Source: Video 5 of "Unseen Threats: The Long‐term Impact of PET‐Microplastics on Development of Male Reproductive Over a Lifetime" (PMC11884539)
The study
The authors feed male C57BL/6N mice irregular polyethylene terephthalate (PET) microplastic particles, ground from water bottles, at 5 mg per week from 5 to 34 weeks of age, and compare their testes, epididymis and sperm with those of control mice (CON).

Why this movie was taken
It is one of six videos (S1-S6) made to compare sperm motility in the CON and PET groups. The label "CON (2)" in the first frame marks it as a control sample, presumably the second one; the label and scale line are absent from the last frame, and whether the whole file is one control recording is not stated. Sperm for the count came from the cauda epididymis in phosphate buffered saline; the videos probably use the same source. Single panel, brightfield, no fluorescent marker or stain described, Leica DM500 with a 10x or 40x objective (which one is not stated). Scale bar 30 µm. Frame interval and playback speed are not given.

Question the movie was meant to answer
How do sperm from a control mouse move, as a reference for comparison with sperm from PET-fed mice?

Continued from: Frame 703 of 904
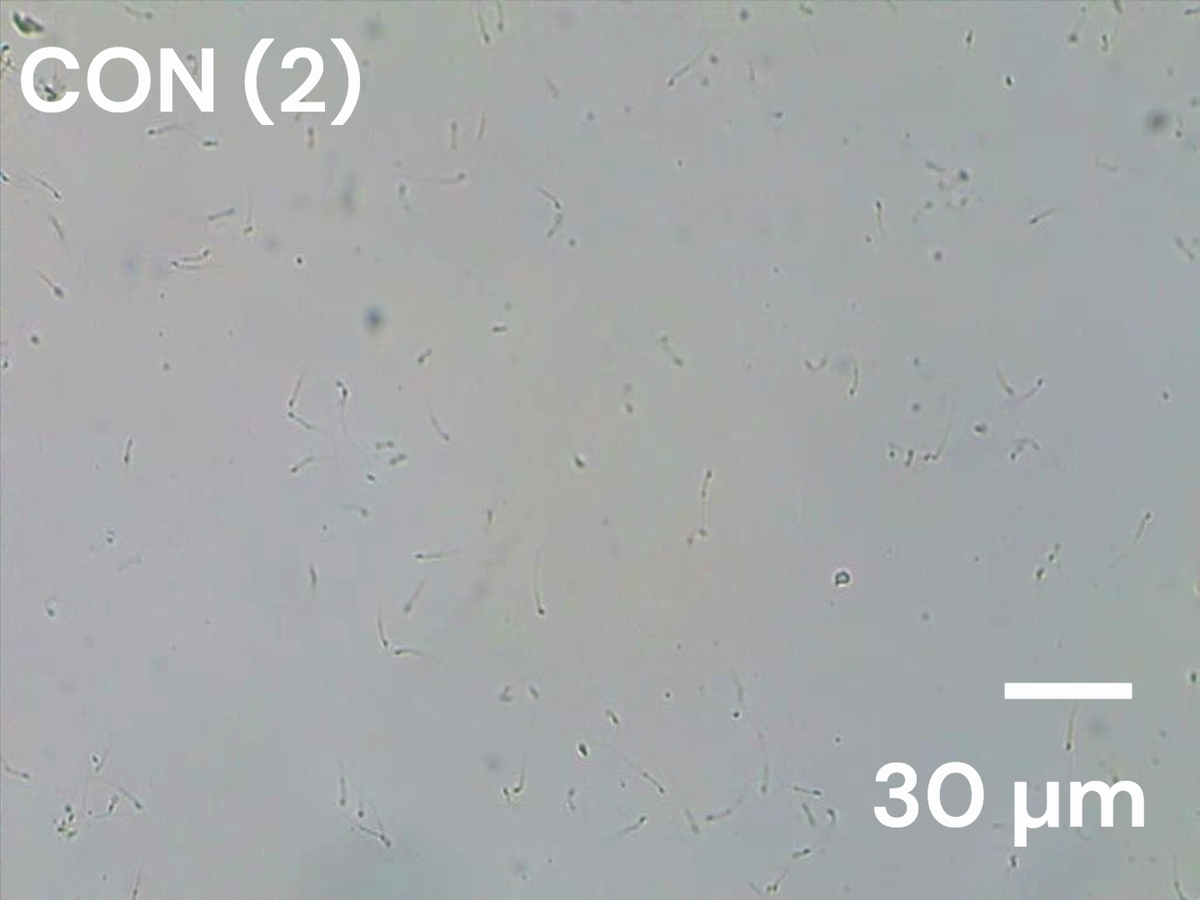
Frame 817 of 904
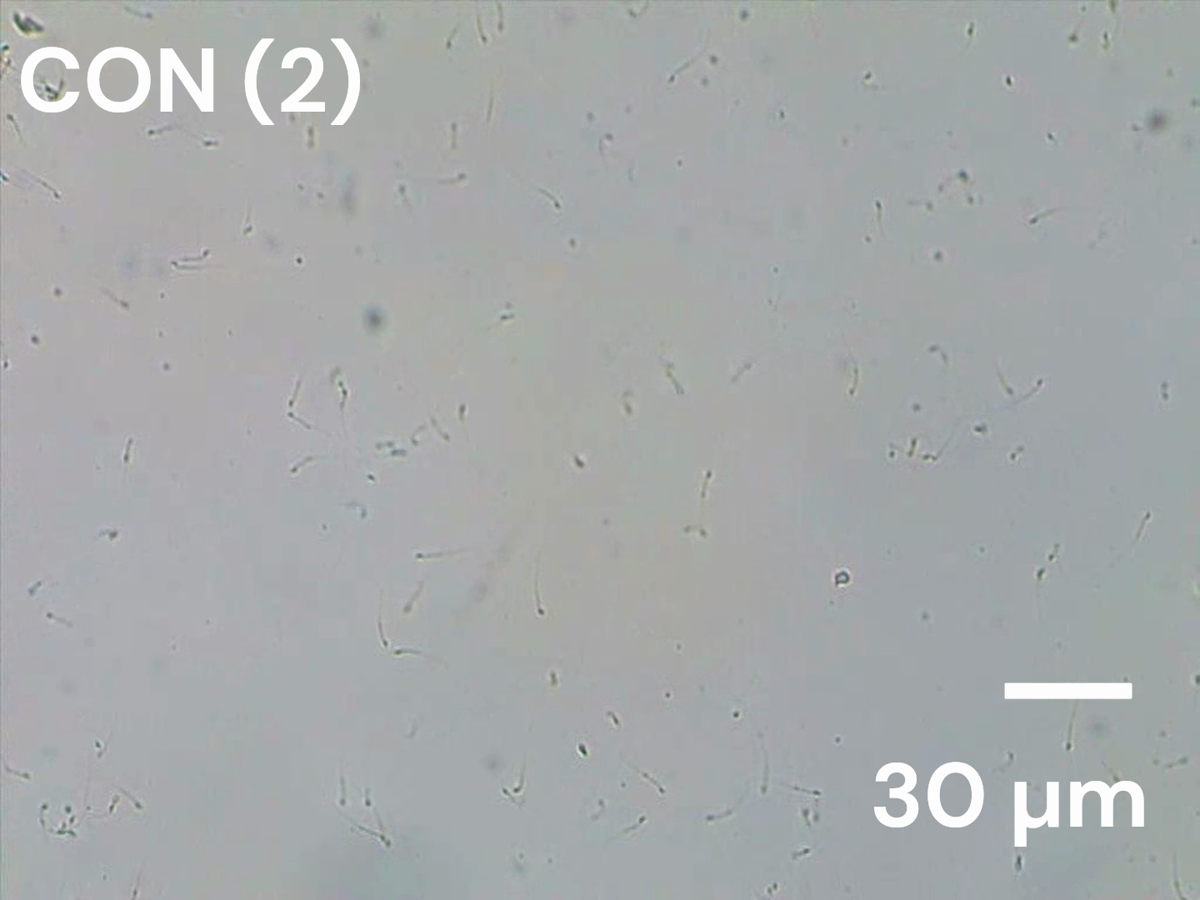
The free control sperm keep swimming on their own paths, and several now pass close to stationary cells without being caught. The clearest climbs from below the V-shaped pair, changing shape as it passes a cell that flexes in place, and ends overlapping the hooking cell beside the pair. That cell's compact outline is now partly two sperm, so its posture cannot be read alone.

Farther up, another sperm crosses rightward past the tail of an upright, stationary cell. To the lower left, one of two close neighbours leaves down and left while the other keeps flexing on its spot. Right of the V-shaped pair, a third moves down past a fixed, slanted sperm. Such close passes suggest that the cells are not generally sticky, so holding probably depends on local head contact with the glass.

The lower cell of the end-to-end pair still bends, the V-shaped pair stays fixed, and the active cells show no obvious energy loss.

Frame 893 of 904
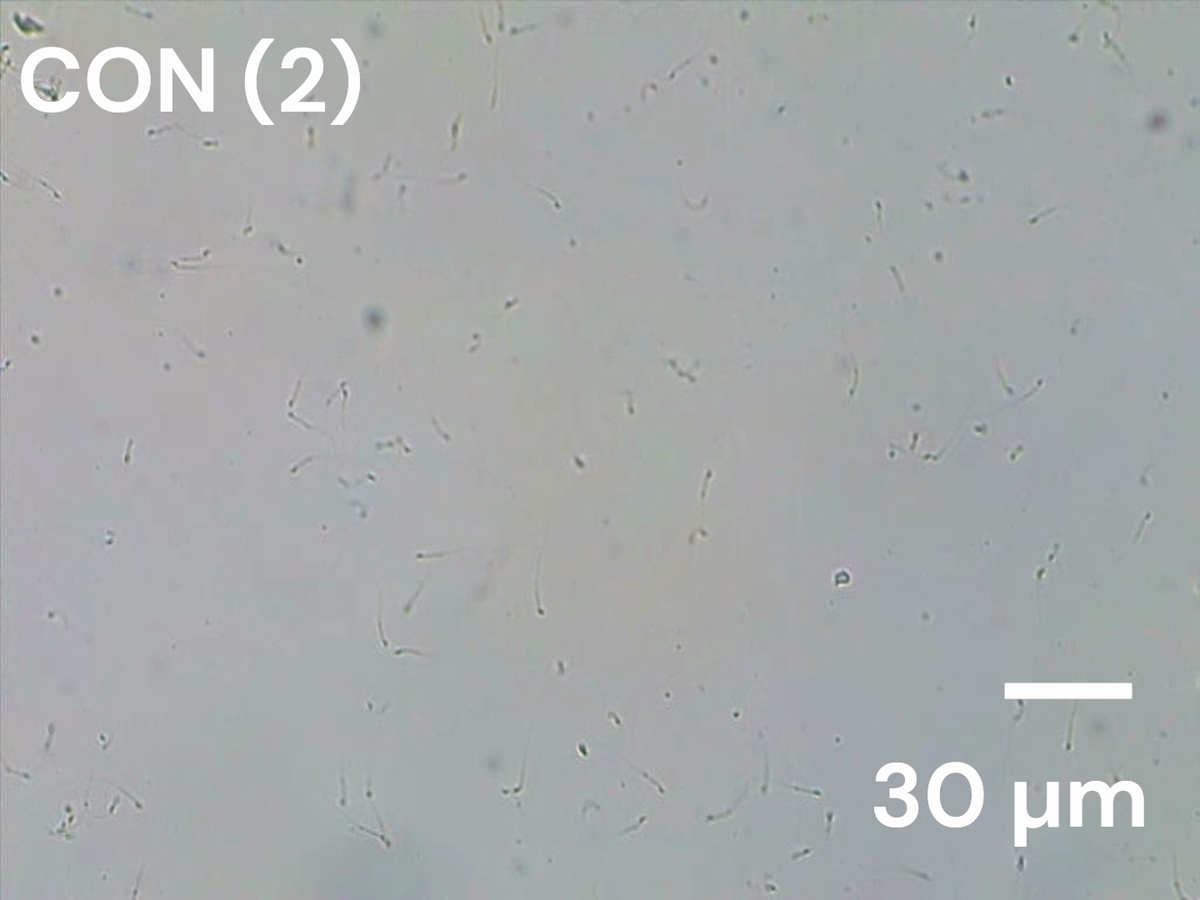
The free control sperm are still progressing late in the recording, so their axonemes keep drawing on usable ATP. The sperm that overlapped the hooking cell beside the V-shaped pair has probably swum through: a swimmer emerges above the pair and heads up and left, while the hooking cell bends on alone. Right of the pair, another leaves its fixed, slanted neighbour and climbs steadily, shrinking to a dot partway before lengthening again, as rolling or out-of-plane bending would produce. Between these two starting points, a third works down and left past a stationary head.

Above the centre, a swimmer advances leftward in small steps until it overlaps the upper flexing cell, too late to show whether it passes or sticks. The tethered cell below and the lower cell of the end-to-end pair still change posture on the spot. The V-shaped and touching-heads pairs have not moved. As a reference, this sample shows persistent but mixed motility, with no visible fading and no clear switch to hyperactivation. The swimmers followed most clearly gain about one visible cell length per 30 frames, but without a frame interval that is not a speed.

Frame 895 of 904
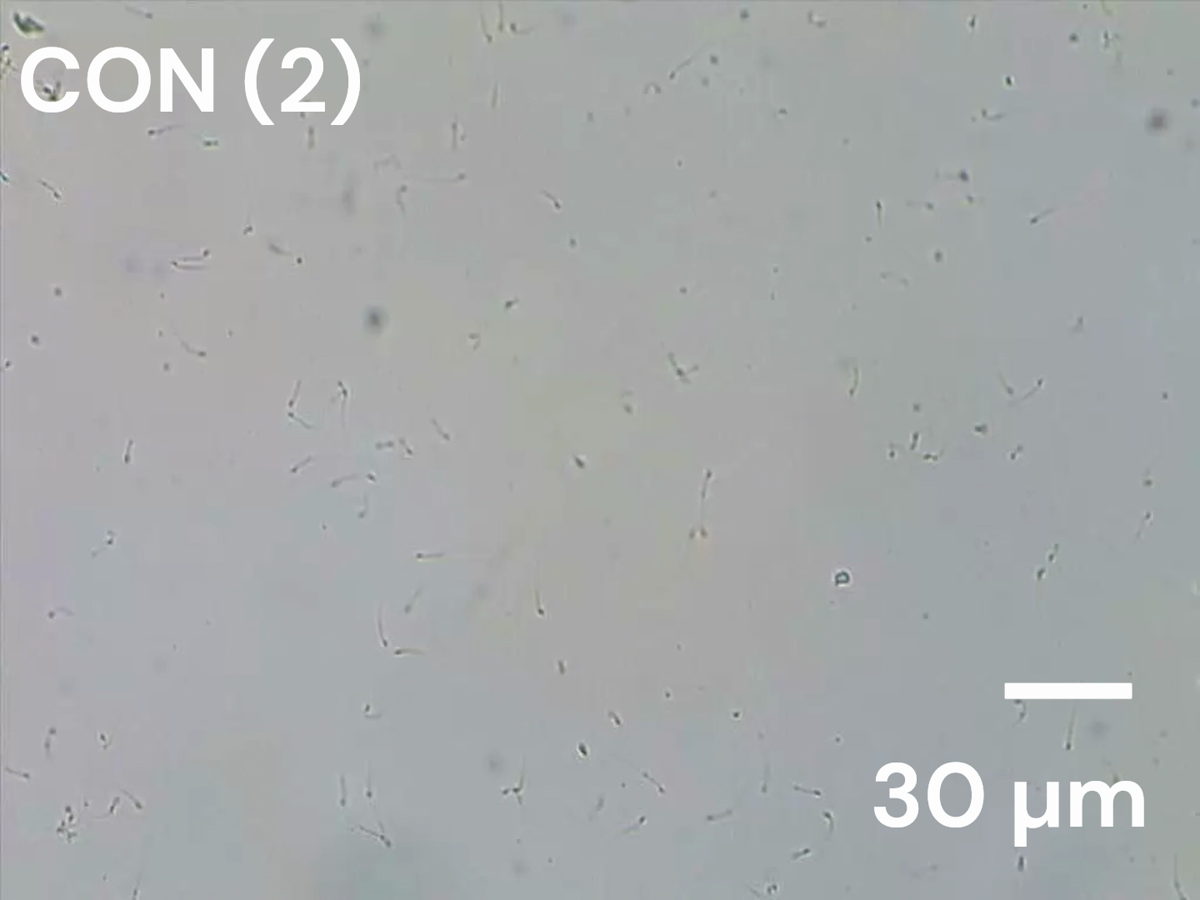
The active sperm still complete large bend changes within two frames while their heads barely move, so late in the recording the axonemes are still cycling much faster than the cells travel. Below the V-shaped pair, a sperm that had shown only separate spots becomes one curved head and tail, and the cell beneath it swings from slanting to nearly upright. Farther left, a sperm's tail swings from below its head to beside it, as expected if dynein sliding is bending the flagellum around a nearly stationary head.

Above the centre, the tethered cell shrinks from a rod to a fainter dot, probably by tilting or bending out of focus. The overlapping cells above it were already branched and now rearrange their arms, so at least one still bends, but whether the newcomer will pass or stick remains unclear. The lower cell of the end-to-end pair forms a small arch. The V-shaped and touching-heads pairs keep their places.

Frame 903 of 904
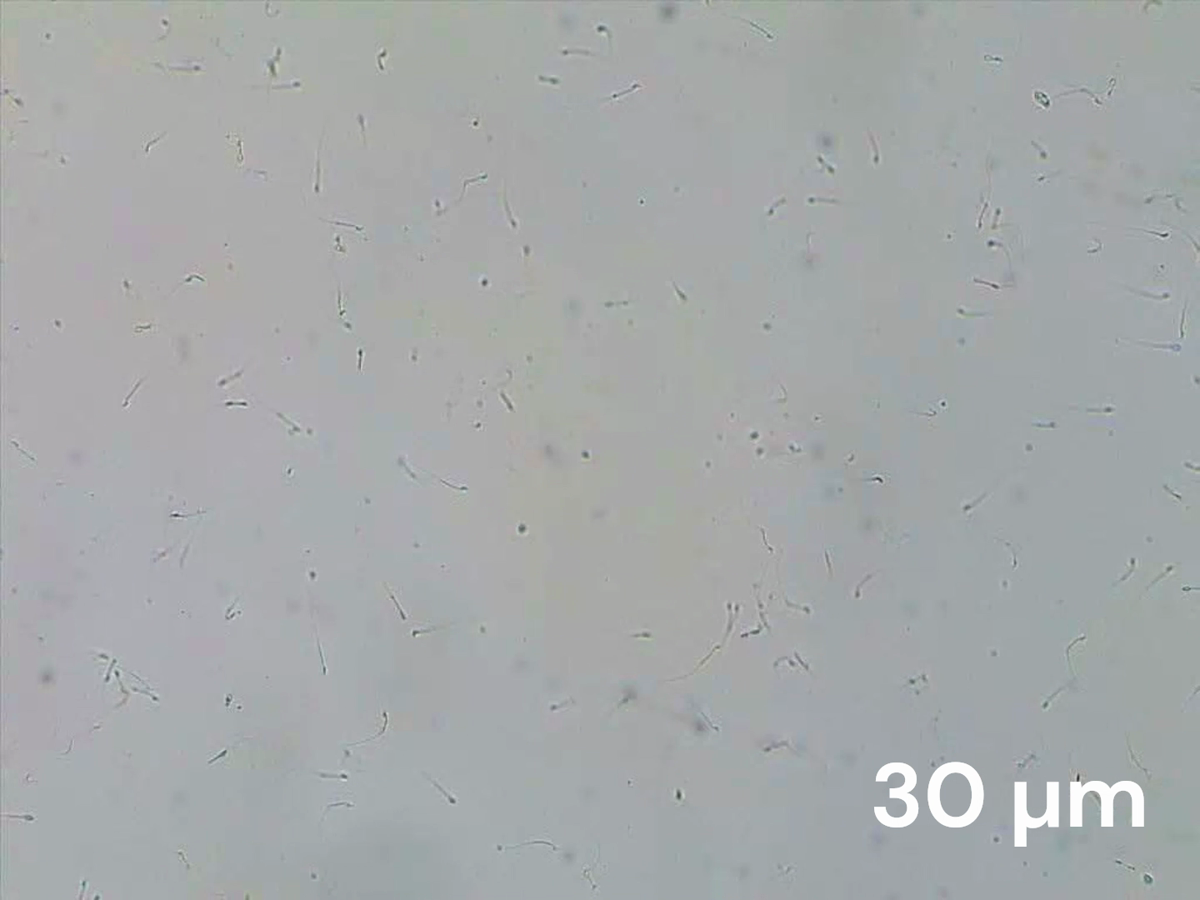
The control sperm are still beating when their field is last seen. Left of the V-shaped pair, one flagellum goes from curved to nearly straight and back to curved around a head that barely moves. Below the pair, another sperm tilts more steeply and a faint neighbour changes its bend. The V-shaped pair holds its place, and the cells overlapping above the centre have not separated, so whether the newcomer passes or sticks stays unresolved.

The last frame shows a different set of sperm. Even the fixed pairs and round bodies are gone at once, which no swimming or flow could do, so this is almost certainly a cut to another field or sample. These cells look more numerous, with clearer tails and a few small clusters, but one still view cannot show which are motile. Without the CON label, their group is uncertain too, so they should not count toward this control reference. Its evidence ends with the earlier field: persistent, mixed motility with no visible decline.

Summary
Mouse sperm swim when dynein motors slide axonemal microtubules and bend the flagellum, using ATP known from other work to come from midpiece respiration and principal-piece glycolysis. In this control sample the cells behave in three main ways from frame 1 to about frame 901. Free swimmers advance on independent headings, the clearest by about one visible cell length per 30 frames: one climbs steadily through frames 1–105, two pass and separate in opposite directions by frame 297, others cross by frames 435 and 549, and several still progress at frame 893. Apparently held cells bend and pivot on one spot, including the cell just above the centre and the lower cell of the end-to-end pair. Other cells, such as the V-shaped and touching-heads pairs, hold their place throughout. A few lie between: the upper flexing cell and at least two short cells shift about seven times more slowly than the swimmers. Opposed headings exclude one shared flow as the cause of swimming, but weak drift of the creeping cells cannot be excluded. Posture changes within two frames (297–299, 595–597, 893–895) while heads barely move, so bending outpaces travel. The area swept by moving cells shows no decline. At frame 903 a different field replaces this one, without the CON label.

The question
The movie answers partly. Control sperm show persistent, mixed motility: some progress along separate paths (frames 1–105, 211–297, 363–435, 619–703), some bend with little or no travel (frames 33–105, 595–619), and some stay still. I saw no clear hyperactivation. Speed, beat frequency and percentage motile cannot be given: frame interval and playback speed are unknown, the whole field repeats about every 12–16 frames, distal tails are often invisible, and the visible cells measure only about 8 µm by a scale bar that is probably wrong. Still cells cannot be called dead without a viability stain.

The files labelled CON (1) and CON (3) show this same recording, frame for frame, with the same unlabelled ending. The three control files are therefore one field, not independent controls. The three PET files show different, sparser fields, but the number of sperm in view depends on dilution and sampling, so this movie says nothing about PET's effect. The unlabelled field at frame 903 should be excluded.

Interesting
Neighbouring sperm in the same fluid either travel or pivot on one spot. Pivoting probably reflects heads stuck to the glass, as seen in other work on mouse sperm even in albumin-containing medium, which reduces sticking (PMC4354980). It would make ordinary motility counts underestimate working flagella. I am fairly sure of the behaviour, moderately of the cause. Test by adding albumin or coating the slide and recording whether pivoting cells swim off.

The V-shaped and touching-heads pairs keep their places from frame 1 to 901, yet swimmers pass over and beside them without sticking (frames 81–159). This could be head-to-head agglutination, or chance neighbours fixed to glass. I am sure the pairs persist, unsure why. Test with gentle flow, high-magnification imaging and viability and acrosome stains.

The upper flexing cell beats like the tethered cell below it, yet shifts by about three visible cell lengths between frames 211 and 899, mostly between 363 and 619. It could be attached and released in turn, swimming weakly with much of its thrust out of plane, or drifting. I am sure it moves, unsure why. Test by continuous high-speed tracking at several focal depths, beside inert beads that report flow.

